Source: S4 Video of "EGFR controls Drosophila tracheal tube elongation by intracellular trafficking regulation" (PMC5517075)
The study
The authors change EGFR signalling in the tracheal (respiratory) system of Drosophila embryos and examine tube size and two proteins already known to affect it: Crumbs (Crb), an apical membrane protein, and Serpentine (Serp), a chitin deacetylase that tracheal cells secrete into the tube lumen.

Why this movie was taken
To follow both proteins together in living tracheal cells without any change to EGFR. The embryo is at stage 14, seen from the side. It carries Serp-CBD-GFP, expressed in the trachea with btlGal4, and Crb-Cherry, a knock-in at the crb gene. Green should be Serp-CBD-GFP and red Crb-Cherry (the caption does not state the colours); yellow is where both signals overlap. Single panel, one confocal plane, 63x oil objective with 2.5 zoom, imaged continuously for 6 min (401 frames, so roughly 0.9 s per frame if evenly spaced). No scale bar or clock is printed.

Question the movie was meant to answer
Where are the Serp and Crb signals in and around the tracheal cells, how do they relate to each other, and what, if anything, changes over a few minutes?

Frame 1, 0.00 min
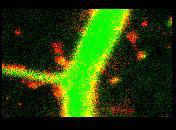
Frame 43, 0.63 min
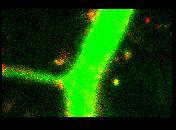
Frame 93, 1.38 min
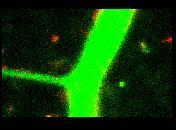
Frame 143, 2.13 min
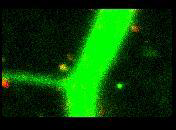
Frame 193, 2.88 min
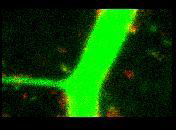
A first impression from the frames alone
A stationary compartment changes from Crb-rich to Serp-rich. Seen: the body is irregular and Crb-rich at 0.00–0.17 min, compact with strong signals from both proteins by 0.33–0.63 min, and mainly Serp by 1.38 min. Serp rises before most of the Crb falls, and the lasting Crb loss exceeds that of the apical outline. The junction body is still clearly double-positive at 2.13 min. Inference: the endosome may collect Serp and then export Crb, giving a cargo-sorting step on a scale of about a minute. Movement in depth can explain the transient dips but less easily opposite early and late changes; bleaching of a small closed Crb pool remains possible.

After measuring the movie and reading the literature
Vesicle's red-to-green shift mostly fading and movement
In a living fly airway cell, one vesicle turns from mostly Crumbs-coloured to mostly Serpentine-coloured in about a minute and a half, but about two thirds of that colour change goes away once overall fading of the red dye is allowed for, and the rest cannot be told apart from movement through a single thin focal plane.

The decisive tests, total Serp and Crb per body in a volume and calibrated bleaching, cannot be run on this single-plane movie. What follows concerns one body, with 21 other mixed tracks for comparison.

Tracheal cells carry Crumbs (Crb) and Serpentine (Serp) in shared endosomes. The first reader saw one beside the trunk turn from Crb-rich to Serp-rich in about 1.4 min and proposed that it collects Serp, then exports Crb.

The colour change is real: the body can be followed to about frame 112, drifting some 8 pixels by frame 93, and its red fraction falls from 0.67 to 0.25. Serp jumps at frames 17-22, x1.65 in a small aperture and x1.24 in a wide one, as a compact yellow spot appears and a red-only remnant beside it fades.

The case for ordered sorting does not hold. Crb-Cherry fades across the whole frame, mean red halving in 30 frames while green is constant. Corrected for this, red rises together with Serp: the fraction is 0.67 at the start and 0.65 to frame 45. Later both dip near frame 80 and recover together. The junction body, offered as a stable control, loses its red, nearly vanishes, and is joined by a new red body.

Raw red fraction falls in 19 of 21 other mixed tracks: 6 of 6 here and 13 of 15 in sister movie S3. Corrected red covaries with green in 18 of 21, as depth changes would give. Serp rising while corrected Crb falls occurs in 1 of 21. The same measurement does register a visible event: the S3 endosome resembling Fig 6D gains and loses green while red at first holds.

Some evidence goes against me. Correction leaves about a third of the change (fraction 0.54 at frames 101-112), 11 of 21 other tracks still drift after correction, red falls fast over frames 44-75, and the brightest apical pixels fade less than the body. Some real Crb loss is therefore possible; its cause, fading of a closed pool, export or degradation, is untested.

The source paper already describes Crb/Serp endosomes that fuse or evolve into distinct vesicles and Crb endosomes that disappear, citing S3 and S4, with Fig 6D, S6 and the Fig 7 model. It neither plots this body nor states this order. My searches found no other report of it.

Conclusion: an ordinary mixed endosome seen in one plane through heavy red fading. Serp-in-then-Crb-out is not excluded; I put it near 0.1.

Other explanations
1. Ordered Serp gain then Crb export in one endosome. For: sudden green gain, still about x1.25 in the widest aperture; fast red fall at f44-75; residual corrected loss; narrower red profile, though thresholding also narrows dim red. Against: corrected red rises with Serp first; corrected red recovers from 3306 (f76-84) to 7139 (f101-112) together with green; the opposite pattern occurs in only 1 of 21 other tracks. About 0.12.
2. A Serp vesicle docks on or fuses with a Crb endosome and a Crb-only part separates at f19-28. Overlaps with the best explanation; no incoming Serp vesicle is seen in plane. About 0.3 as the cause of the green step.
3. One vesicle replaced by another at the same place. Against: continuous track to f112. About 0.08.
4. Crb degradation, as the paper suggests for disappearing Crb endosomes. Not separable from dye fading; could account for the residual in 11 of 21 other tracks. About 0.1.

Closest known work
PMC5517075 (opened; source and nearest): same proteins, same movie, same kind of event. Differs: in Fig 6D Serp leaves the endosome, and no per-body intensities are given. Left as new: only the possible order Serp in, then Crb out, which is not supported here.
PMC4302886 (opened in passages): fat-body Serp reaches the tracheal lumen, needing rab9 and shrub; no Crb timing in those passages.
PMC6399233 (opened in passages): DrICE affects trafficking of Crb and Serp; not live two-cargo sorting in those passages.
PMC8635980 (opened in passages): maturing mammalian endosomes export recycling cargo; ordinary endosomes leave focus within seconds or minutes.
PMC4728308 (abstract only): Rac1, Rab5-dependent Crb endocytosis.
PMC13034455 (abstract only): dark states in mCherry photobleaching.

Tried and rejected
- Apical band, bright ridge and frame mean as fading references disagree after about f50 (band 0.31, ridge 0.68 at f107), so no exact Crb loss can be given.
- Frame-mean fading as the whole explanation: rejected; about one third of the change remains here, and 11 of 21 other tracks still drift.
- Whole-frame focus shift as sole cause: the branch dims at f17-48 and recovers (peak 196, 158, 198-206), but body green stays above its start.
- Saturation and repeated frames: rejected.
- Constant green spill into red: lumen red falls 39 to 8 while green stays saturated.
- Junction body as stable control: rejected.
- Automatic tracks may switch identity, so counts are a range guide, not independent events.

